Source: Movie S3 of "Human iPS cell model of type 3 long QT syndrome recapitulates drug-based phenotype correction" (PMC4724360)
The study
The authors reprogrammed skin fibroblasts from a patient with type 3 long QT syndrome (heterozygous SCN5A p.R1644H, cardiac sodium channel) and from an unrelated healthy donor into human induced pluripotent stem cells (hiPSCs). They put both lines through cardiac differentiation protocols to compare electrical behaviour and drug responses.

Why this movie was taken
It is part of the basic characterisation of the healthy control line. It shows one cell cluster from wild-type hiPSCs after directed differentiation, in which dissociated hiPSCs are aggregated into embryoid bodies and treated with BMP4, CHIR99021 and FGF2, then later the Wnt inhibitor IWP-2. Companion movies show the patient line and a second protocol (END-2 feeder co-culture). It is a single-panel, transmitted-light view; no fluorescent marker, drug or electrical stimulation is mentioned for it. The file has 30 frames. Culture age, frame interval and scale are not given, and no clock or scale bar is visible in the frames supplied.

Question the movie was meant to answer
Does the differentiated wild-type cluster show any activity of its own, and if so, where and with what timing?

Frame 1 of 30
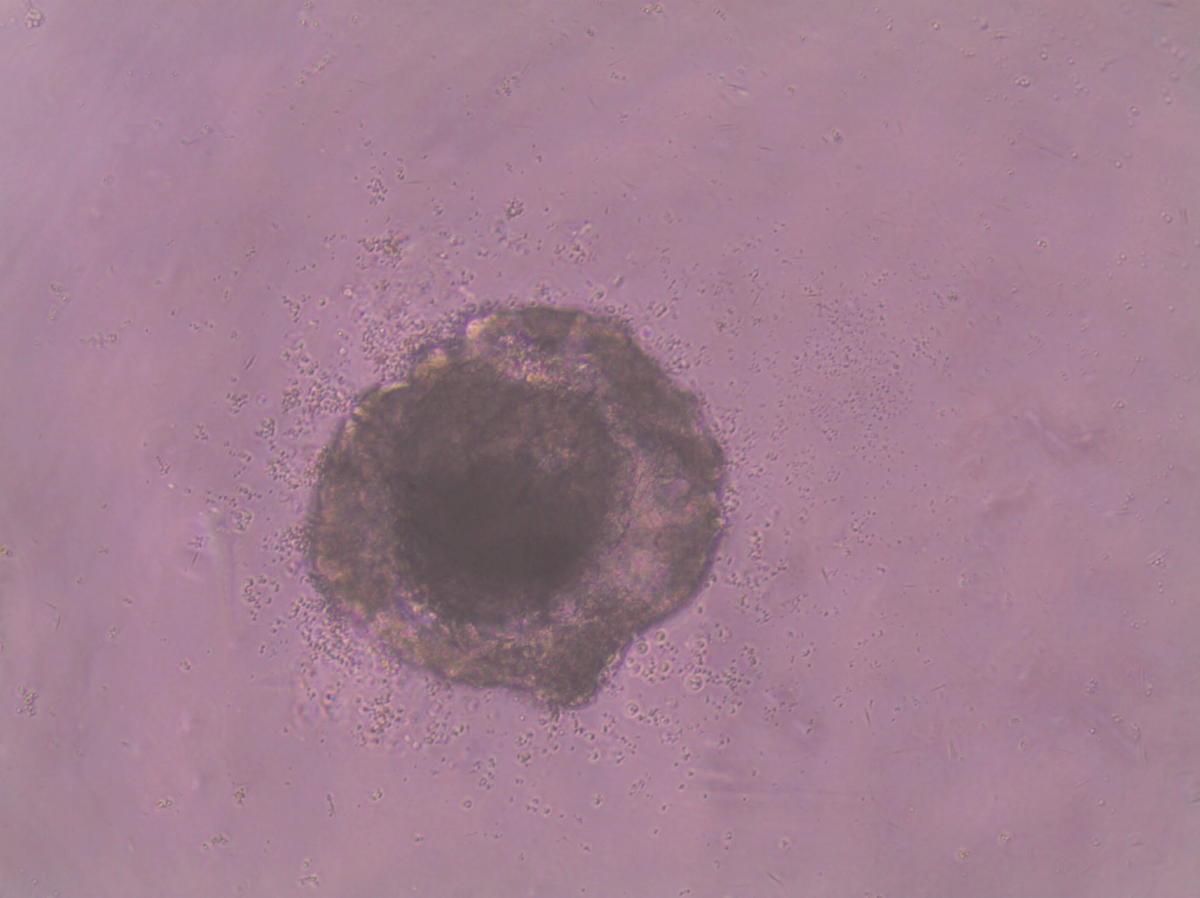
The system is a human embryoid body: wild-type hiPSCs pushed toward mesoderm by BMP4, FGF2 and Wnt activation with CHIR99021, then toward a cardiac fate when IWP-2 shuts Wnt signalling down. In other work such aggregates contain cardiomyocytes mixed with non-muscle cells. Some cardiomyocytes depolarise spontaneously; sodium current through SCN5A channels helps drive the upstroke, calcium entry triggers release from the sarcoplasmic reticulum, and sarcomeres shorten. Gap junctions pass the depolarisation on, so coupled cells contract together. The movie asks whether this healthy cluster does this unaided, in which part, and with what rhythm.

Here the tissue has compacted into one cohesive body with a smooth outer boundary. Its core is so thick that it blocks most transmitted light, while the surrounding rim is thinner, uneven and more translucent, with paler pockets that may be fluid-filled cavities, and a blunt lobe projecting from one edge. Small rounded cells and fragments lie around it, probably cells shed or dying during differentiation. Nothing in unlabelled tissue marks which cells are cardiomyocytes, and a single frame cannot tell rest from contraction. The rim and lobe, with their visible texture, are where shortening would be easiest to detect; movement deep in the core could be hidden.

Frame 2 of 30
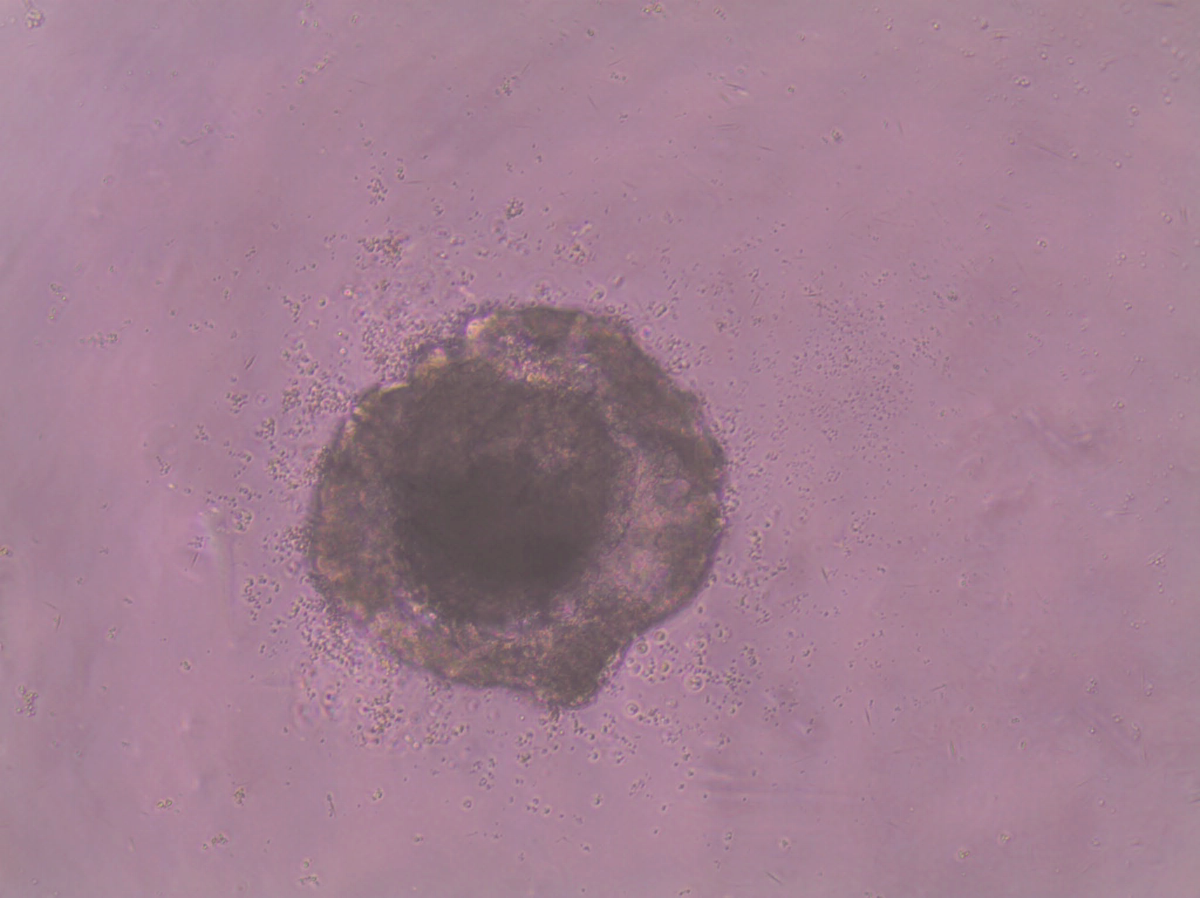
The embryoid body shows no contraction over this interval: its outer boundary, the blunt lobe, the translucent pockets of the rim and the edge of the dense core all hold their positions, and the shed cells around it are not tugged or displaced. If the aggregate contains beating cardiomyocytes, the simplest reading is that they are between beats. In hiPSC-derived cardiomyocytes studied elsewhere, calcium is cleared from the cytosol and the sarcomeres stay relaxed while the membrane drifts slowly back toward threshold, a phase in which the tissue looks still.

One still pair cannot separate that pause from tissue that does not beat at all, from shortening hidden in the opaque core, or, since the frame interval is unknown, from two samples taken at the same phase of a cycle. It does provide a provisional resting shape against which any later shortening of the rim or lobe can be judged.

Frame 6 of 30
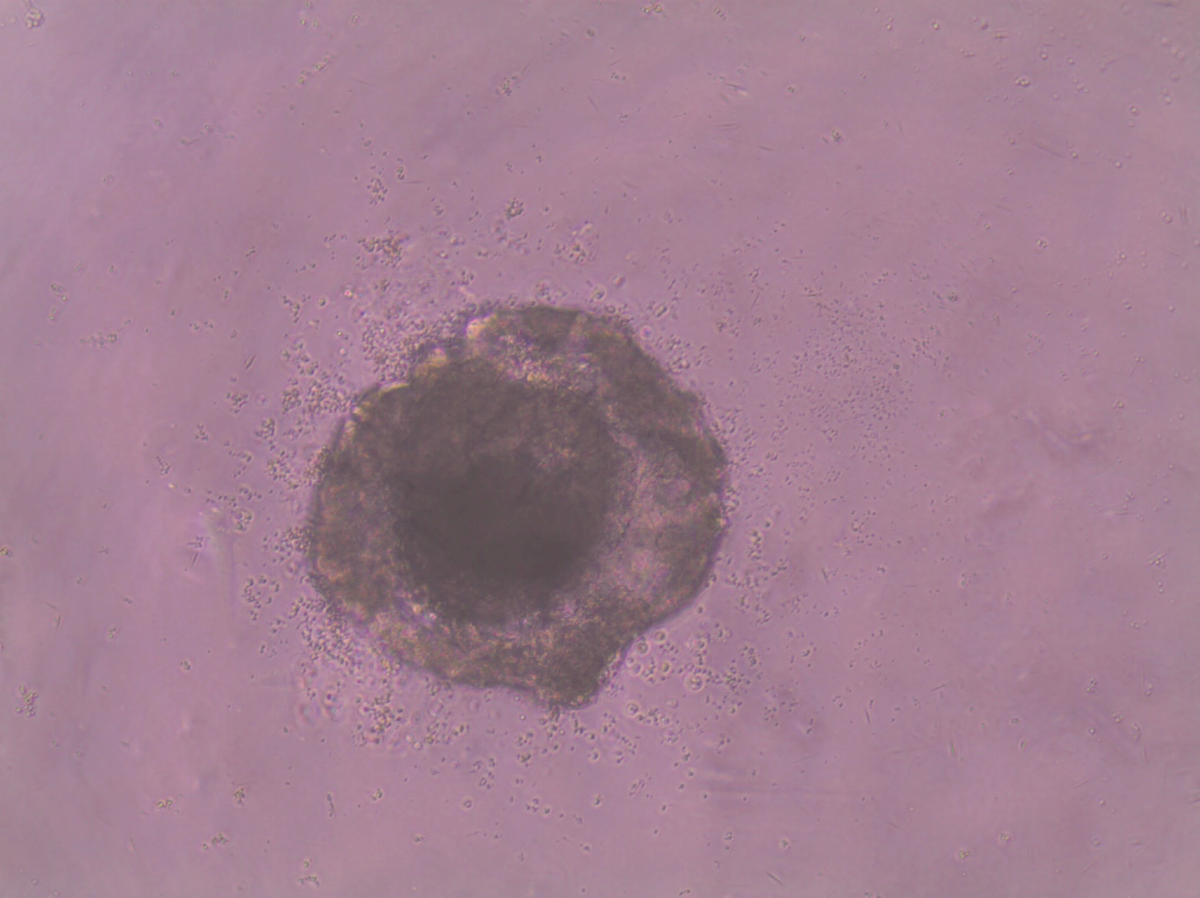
The embryoid body still shows no contraction, but it is not perfectly still. The flank with the broad pale pocket creeps outward by a barely detectable amount, about 0.2% of the aggregate's width, in shrinking steps that have almost stopped by this frame. The lobe and the rest of the rim keep their shape and spacing, and the shed cells stay in place, so this is a small movement of the tissue and not of the whole view.

A slow, decelerating outward creep is what matrix and non-muscle cells would do at the end of recovery from a contraction that finished before recording began. That would make this quiet stretch diastole, with cytosolic calcium low and sarcomeres relaxed while pacemaking cells approach threshold. Slow drift of resting tissue would look the same, so non-beating tissue is not excluded, and weak shortening inside the opaque core could escape notice. With no frame interval given, the length of this quiet period cannot be turned into a beating rate.

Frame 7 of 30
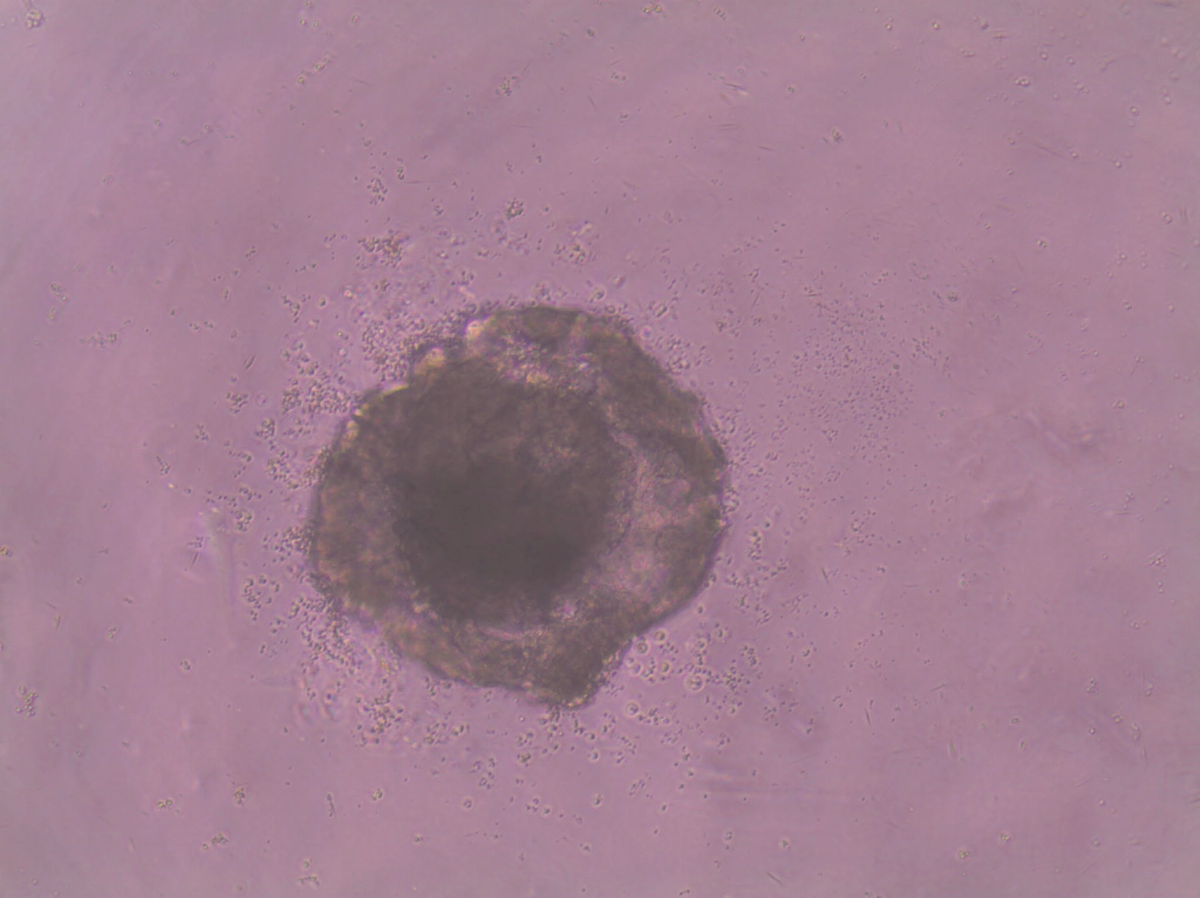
The embryoid body makes its first clear movement, most likely the contraction of cardiomyocyte-rich tissue. Much of the rim deforms within one frame: the strip between the core and the blunt lobe, the rim beside it on the side away from the broad pale pocket, and the granular rim opposite the lobe. Texture there blurs and rearranges, a pale crescent opens along the edge of the core, and the lobe's flank straightens. The outer margin of the pale-pocket flank has not yet moved and the shed cells hold their places, so the tissue is deforming rather than the whole view shifting.

No stimulus is mentioned, so pacemaking cells within the aggregate probably reached threshold on their own, and the resulting calcium release shortened sarcomeres in coupled neighbours. The strongest movement lies in the rim beside the lobe, where tissue shifts toward the core, but passive tissue there could be pulled by cells hidden in the core, so this does not locate the pacemaker. The earlier stillness now fits a pause between beats better than non-beating tissue, though relaxation and a repeat are needed to confirm a beat and its rhythm.

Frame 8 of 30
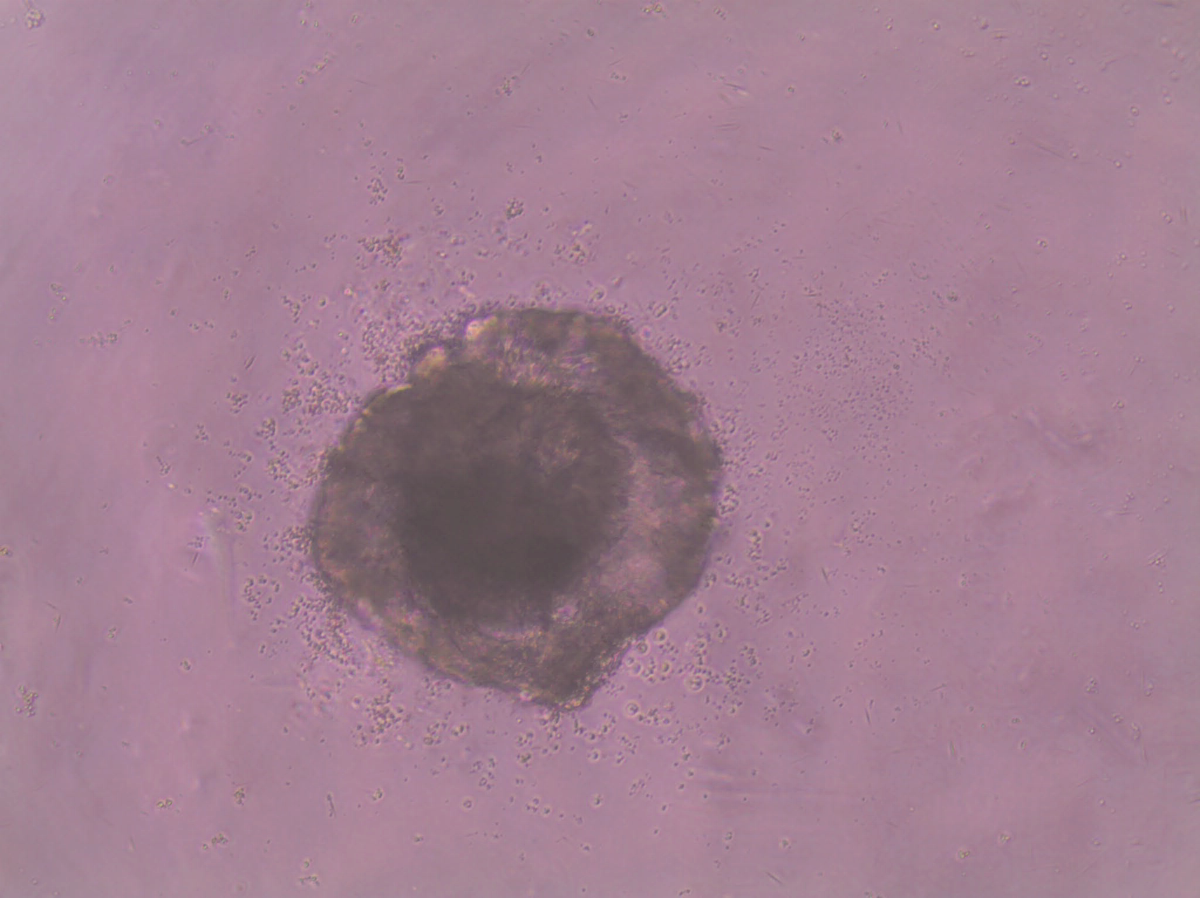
The embryoid body is still contracting, and the flank with the broad pale pocket, whose margin had not moved a frame ago, now joins in. That margin has come in by nearly half of a visible pull, about 2% of the aggregate's width, and the texture of the pocket blurs. The opposite margin draws in by about 1%, the lobe comes to a sharper point, and the rim opposite the lobe keeps moving, its texture smeared by movement during the exposure. The surrounding shed cells stay put. The pale crescent beside the core persists, so this does not look like a simple return to rest.

The later involvement of the flank could mean that depolarisation spread through gap-junction-coupled cardiomyocytes. However, excitation usually crosses such small aggregates quickly, so growing force in cells already activated, first taking up slack and then dragging compliant tissue on this side, is at least as likely. The opaque core could also be pulling on the rim from within. Neither conduction direction nor pacemaker site can be read from this, and relaxation has yet to be seen.

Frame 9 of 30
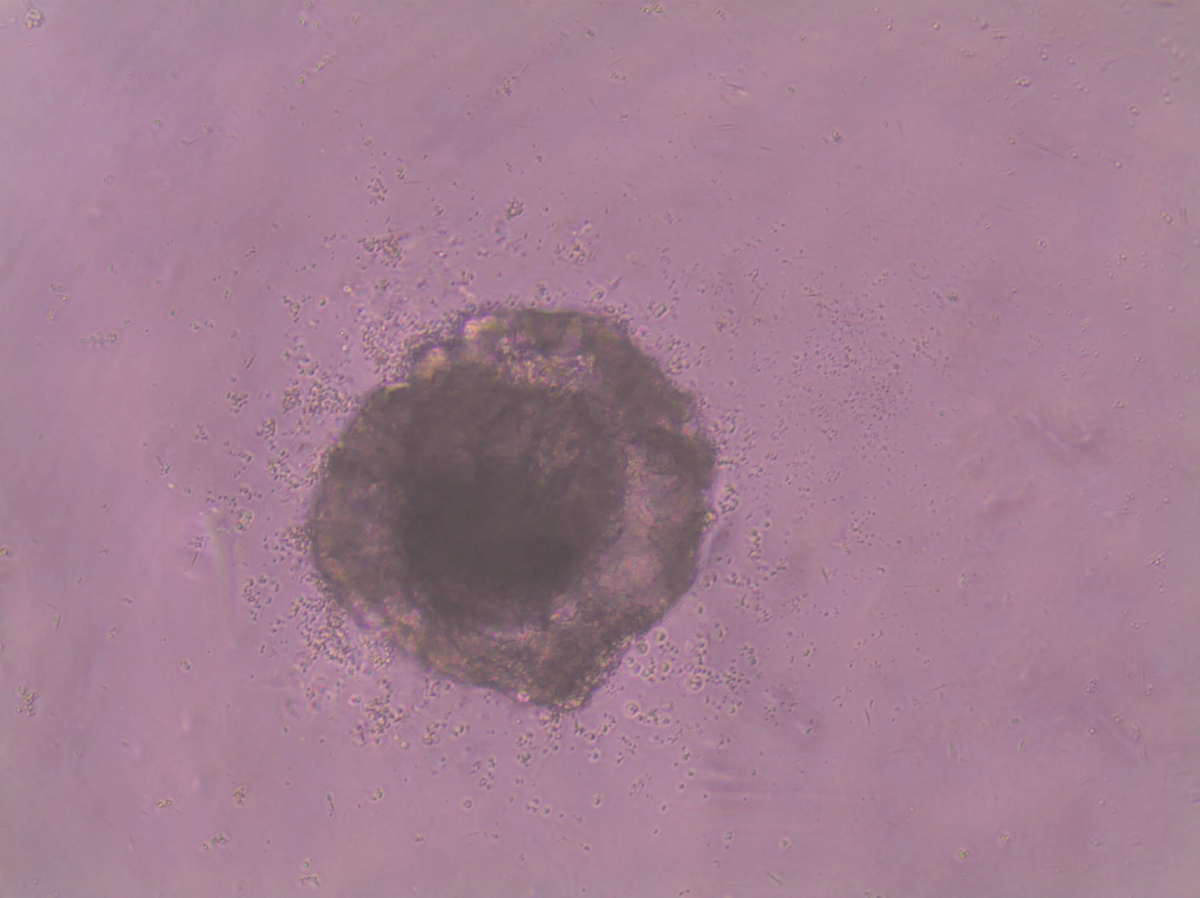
The embryoid body is still shortening, and the deformation is now concentrated in one flank of the rim, on the side with the broad pale pocket. That margin has pulled in by about 4% of the aggregate's width and turns from a smooth curve into an angular, notched outline. A faint edge lies just outside it, possibly thin matrix or a cell layer that did not follow. The opposite margin has stopped moving inward and eases back a trace, but remains inside its resting position. The body's projected area is down by roughly 3–4%, so if its volume is nearly constant it must be thickening along the line of sight, which fits the dark area of the core spreading.

The rim opposite the lobe, smeared a frame ago, is crisper again, so that part has slowed. The cluster is therefore probably near peak shortening, with cytosolic calcium still high and cross-bridges holding force, rather than relaxing: the pale crescent remains and the resting outline has not returned. Strong, uneven shortening suggests cardiomyocytes are concentrated in or anchored to this flank, although softer non-muscle tissue there could simply be buckling under a pull from the core.

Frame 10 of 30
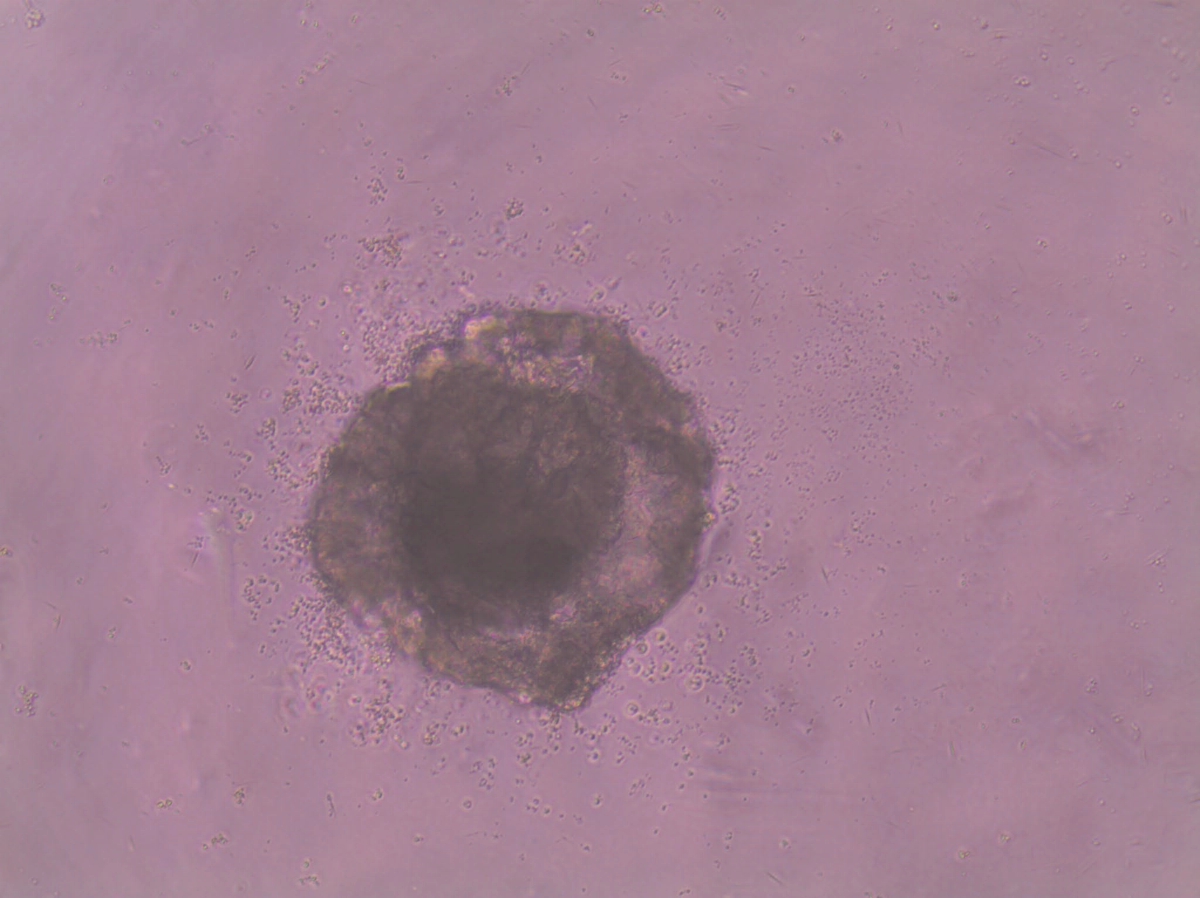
The embryoid body appears to hold its contraction, with little further shortening and no clear relaxation. The pulled-in flank keeps its angular, notched outline with the faint edge just outside it. The lobe stays pointed, the pale crescent beside the core remains open, and the remaining differences within the rim are too small to count as new movement.

After three intervals of visible deformation, this near-stillness fits the top of a beat, where the force from cycling cross-bridges is roughly balanced by the stretched matrix and non-muscle tissue. Cytosolic calcium is probably still raised, since relaxation requires its return to the sarcoplasmic reticulum and export from the cell. The resting outline has not come back, so this is a different stillness from the pause before the contraction. A lasting change in shape remains possible until the tissue recoils, and without a frame interval the hold cannot be converted into a contraction or action potential duration.

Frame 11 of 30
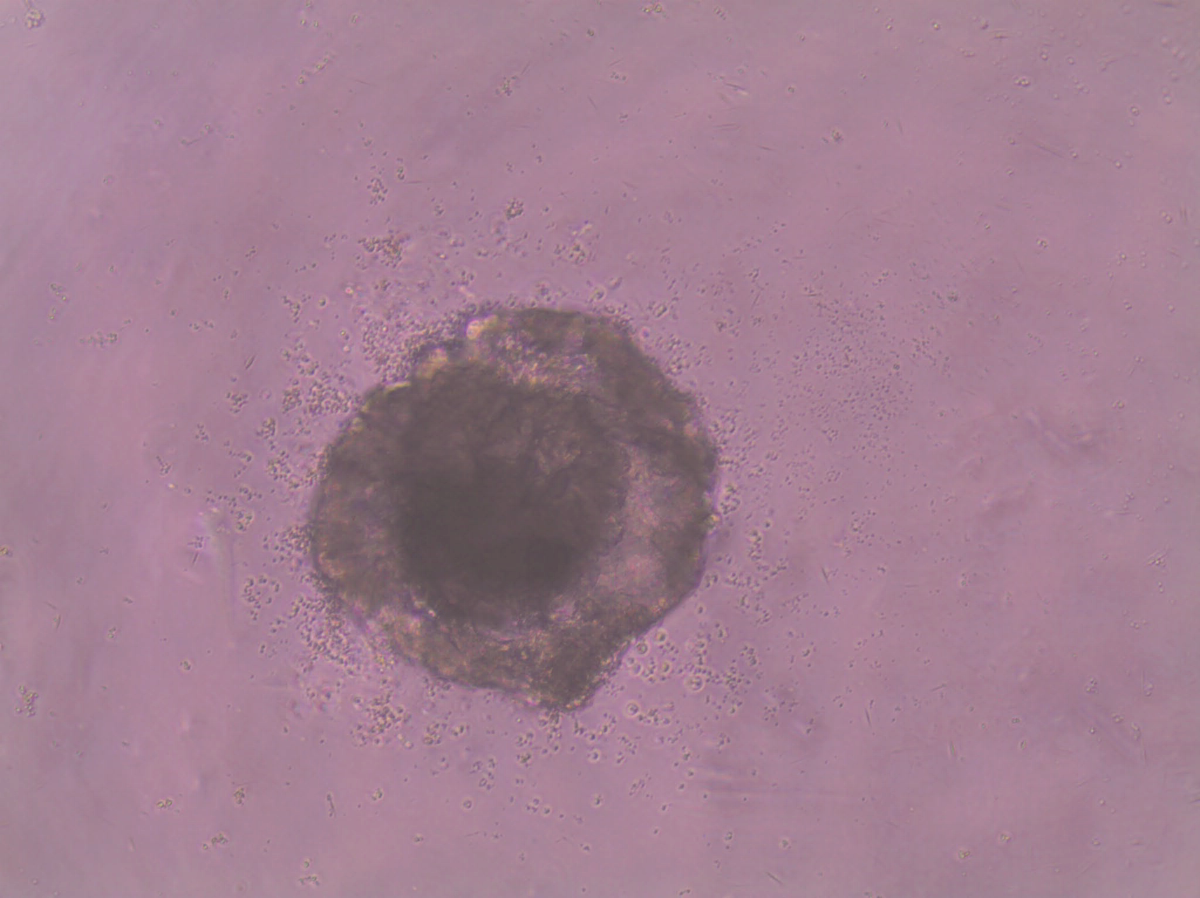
The embryoid body is beginning to relax. The flank that pulled in most strongly now moves back outward by about a quarter of its inward travel: its notched margin fills out toward the faint edge just outside it, and the gap between them largely closes. The rim beside the lobe and the rim opposite it rearrange strongly in the same interval, with texture softened perhaps by movement during the exposure. The pale crescent beside the core narrows. The shed cells stay put, so the tissue itself is changing shape.

Partial recoil argues against a lasting change in shape and supports a beat. In cardiomyocytes generally, SERCA returns calcium to the sarcoplasmic reticulum and the sodium-calcium exchanger exports it; as calcium leaves troponin, cross-bridges detach and stretched matrix and neighbouring cells pull the tissue back. That is the likely process here, though calcium is not measured.

Recovery is incomplete: the lobe is still fairly pointed and the margin opposite the flank has moved out only slightly. Because several parts of the rim move together, there is no sign that the flank relaxes first.

